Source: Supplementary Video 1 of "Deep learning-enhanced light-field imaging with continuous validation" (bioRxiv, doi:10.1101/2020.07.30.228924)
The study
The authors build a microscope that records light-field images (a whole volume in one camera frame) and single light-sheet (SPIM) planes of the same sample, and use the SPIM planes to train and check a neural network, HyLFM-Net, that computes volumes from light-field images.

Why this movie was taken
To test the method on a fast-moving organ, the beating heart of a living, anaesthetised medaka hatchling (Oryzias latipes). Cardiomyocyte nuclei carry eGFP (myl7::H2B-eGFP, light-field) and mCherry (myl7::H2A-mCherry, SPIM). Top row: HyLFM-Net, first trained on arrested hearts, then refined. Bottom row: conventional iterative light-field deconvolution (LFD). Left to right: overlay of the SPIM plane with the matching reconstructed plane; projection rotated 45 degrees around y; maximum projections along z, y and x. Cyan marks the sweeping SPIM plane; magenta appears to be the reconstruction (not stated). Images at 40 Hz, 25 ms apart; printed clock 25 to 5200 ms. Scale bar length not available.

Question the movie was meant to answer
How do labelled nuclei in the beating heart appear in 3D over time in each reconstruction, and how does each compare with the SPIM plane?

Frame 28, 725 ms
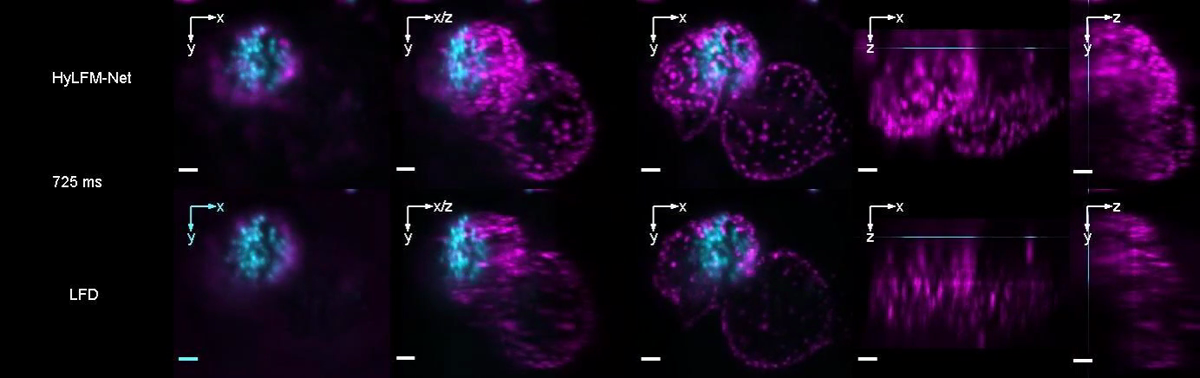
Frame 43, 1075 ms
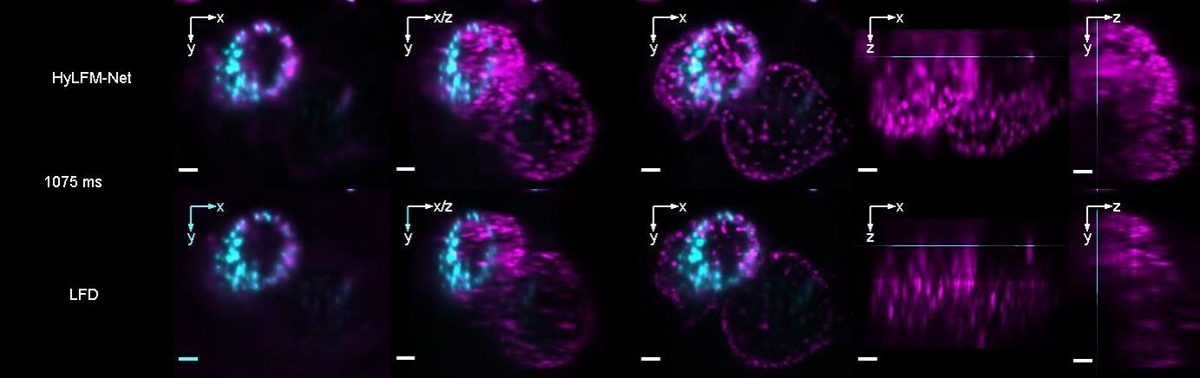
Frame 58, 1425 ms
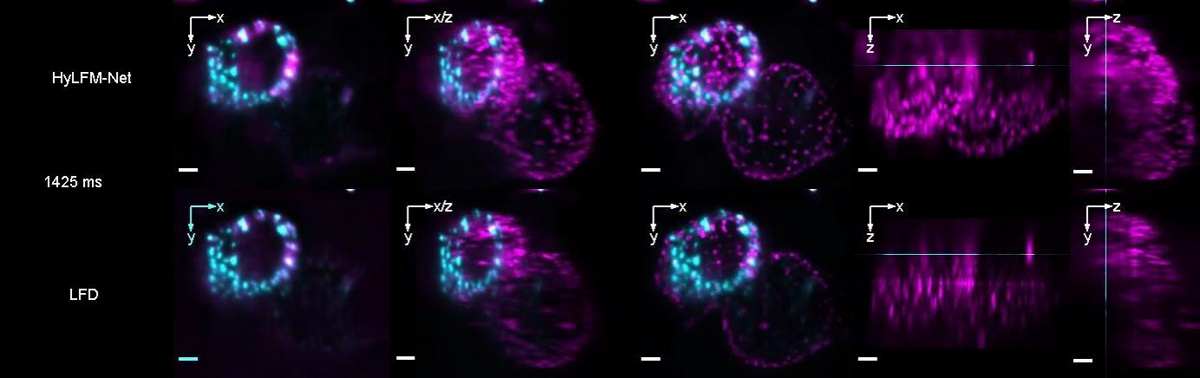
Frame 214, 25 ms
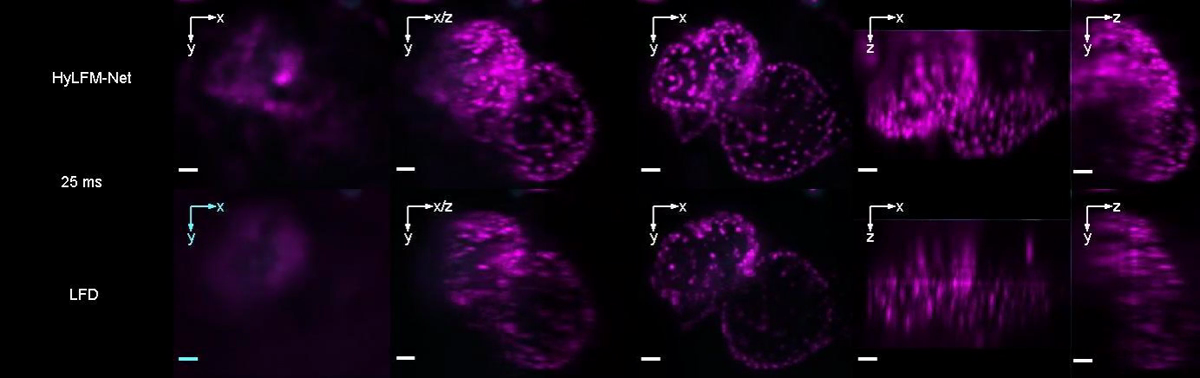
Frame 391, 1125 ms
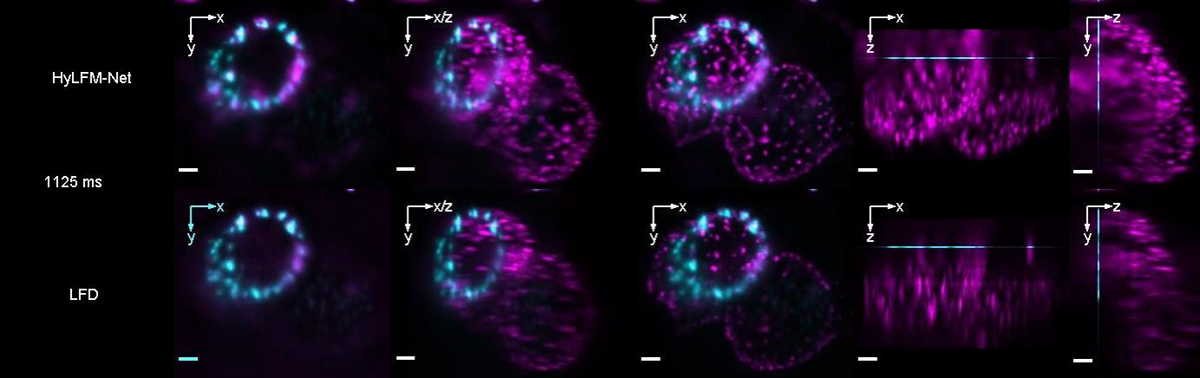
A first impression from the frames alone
The ventricle starts opening before the atrium visibly collapses. Frames: the ventricular outline is about half widened at 775 ms while the atrium is still large. Ventricular nuclei are already spreading at 1125 ms, ahead of the atrial collapse near 1225 ms. My earlier estimate was a lead of about 33 ms between half-way points. Inference: the ventricle fills early through elastic recoil or atrial pressure, and atrial contraction then tops it up. In textbook descriptions of embryonic and larval hearts, ventricular filling depends mainly on atrial contraction, so a large early share would matter. Outlines are not volumes, and the lead is close to the 25 ms sampling interval.

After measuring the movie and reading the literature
Fish ventricle opens before the atrium squeezes
In movies of beating medaka hatchling hearts, the ventricle's outline widens part of the way before the atrium's outline shrinks on every measured beat, which fits an early filling phase already described in zebrafish, though no movie shows how much blood moves.

Does the ventricle of a hatchling medaka start to open before its atrium contracts? By chamber outline, yes, in 14 of 14 complete beats of this recording. What the movies cannot test is whether blood enters then, what drives it, or whether it would persist with the atrium silenced: no flow, pressure, calcium or blocked-atrium recording exists.

Frames from 209 on replay one 5.2 s recording, so I measured its 209 time points once each. In the 356 ms beat, the ventricle passes its half-way size 34.4 ± 2.8 ms before the atrium, close to the reader's 33 ms. At 775 ms the ventricle has made 47% of its rise and the atrium 16% of its fall.

The dividing line between chambers moves, so I also timed walls. The atrial bottom wall lags the ventricle by 73 ± 4 ms at the 10% level in 13 of 13 beats, and the conventional reconstruction agrees within 2 ms on its onset. Light-sheet planes, which need no network, show the same order in 9 of 9 beats of Movie 2 and 11 of 11 at each of two depths in Movie 3. Movies 1 and 2 may be one fish.

One measurement went the other way. The atrial wall nearer the inflow reaches its 10% level before the ventricle in 12 of 13 beats, though the ventricle leads it at 50% in all 13. Much of that early movement is a slow, partly reversing drift during late ventricular contraction, probably tugging. Real shortening at the inflow end is 5-6% by 53 ms and 12-13% by 65 ms, when the ventricle is 38-49% open. So about a third of the outline change precedes clear atrial shortening; the rest increasingly overlaps a contraction sweeping toward the canal.

Local ventricular stretch, an outward deep edge and a growing total silhouette favour filling during relaxation. They do not prove it: outlines include muscle, and depth is clipped.

The source paper uses these hearts to test image quality. Its medaka text, Fig. 2 and Supplementary Figs 7 and 8 show stills and quality scores, not chamber timing. The nearest paper describes an early suction wave and a later atrial wave in developing zebrafish; adult zebrafish have both, the atrial dominant, and salmon vary.

I conclude that the timing is real, its mechanism is plausible but untested, and this is a medaka example of known two-phase filling.

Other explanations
1. Early filling is partly atrial pumping that begins out of sight near the inflow. For: top-right wall 10% level precedes V in 12/13 beats, and inflow strain is 5-6% by 53 ms. Against: that strain is only 0-2% at 29-41 ms, when V is already at 0.13-0.26, and the wall's drift partly reverses. It certainly trims the early share; as cause of the whole lead about 14%.
2. Ventricular shape change or AV-plane shift without net inflow: about 12% as main cause. For: the left wall starts outward at -22 ms while the right wall still moves in. Against: local stretch in three ventricular regions and outward deep-edge motion.
3. Segmentation or network artefact: about 3%. LFD free walls and SPIM planes repeat the order.
4. Sampling jitter or replay: under 1%; 14/14 beats, and Movie 3 at 10 ms.
Anaesthesia may change the size of the lead; not testable.

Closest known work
NEAREST: PMC2773122 (Vermot 2009, zebrafish valve development; opened) names an E wave as 'early diastolic filling due to ventricular suction' and an A wave as filling by atrial contraction, and lengthens the gap with lidocaine. Same phenomenon in developing fish; differs in species and in describing filling rather than muscle-wall timing. Left as new: only the medaka timing and the size of the early outline share.
PMC5278526 (adult zebrafish echocardiography; opened): both waves, A dominant, E/A 0.2-0.3 in adolescents and 0.06 in adults. Older fish, velocities.
PMC9635730 (masu and cherry salmon; opened): biphasic filling in cherry salmon, atrial only in masu, fused waves at some heart rates. Adults.
PMC8221393 (zebrafish 2-5 dpf chamber volumes; opened): roughly inverse volume curves; no lead analysed in passages read.
PMC3751826 (moving-wall flow model; opened) and PMC10060984 (atrial preload; opened): nothing on an early lead in the passages returned.
PMC3936829 (medaka heartbeat initiation; not opened, search opening only): earlier stage, back-and-forth flow.

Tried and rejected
A higher HyLFM threshold (40) and LFD whole-chamber segmentation leaked through the dim atrial wall; LFD used only for walls. First SPIM segmentation of Movie 2 failed in many frames; column-fill worked for z=-40. Atrial deep z edge too noisy. Movie 3 z=-20 at 25% paired two beats wrongly (-112, -103 ms), so only its 50% level is quoted. Ventricular left wall rejected as an onset marker: it moves before the area minimum. Atrial top-right wall at 10% went against the reading in 12/13 beats and is reported, not discarded. Chamber volumes not attempted: z is clipped and chambers overlap in side views. Flow strain comes from a phase-averaged projection of superposed sheets; after a full cycle, atrial patches close to 0.93-1.17 of their area with 1.8-5.6 px drift, so it is supportive only.

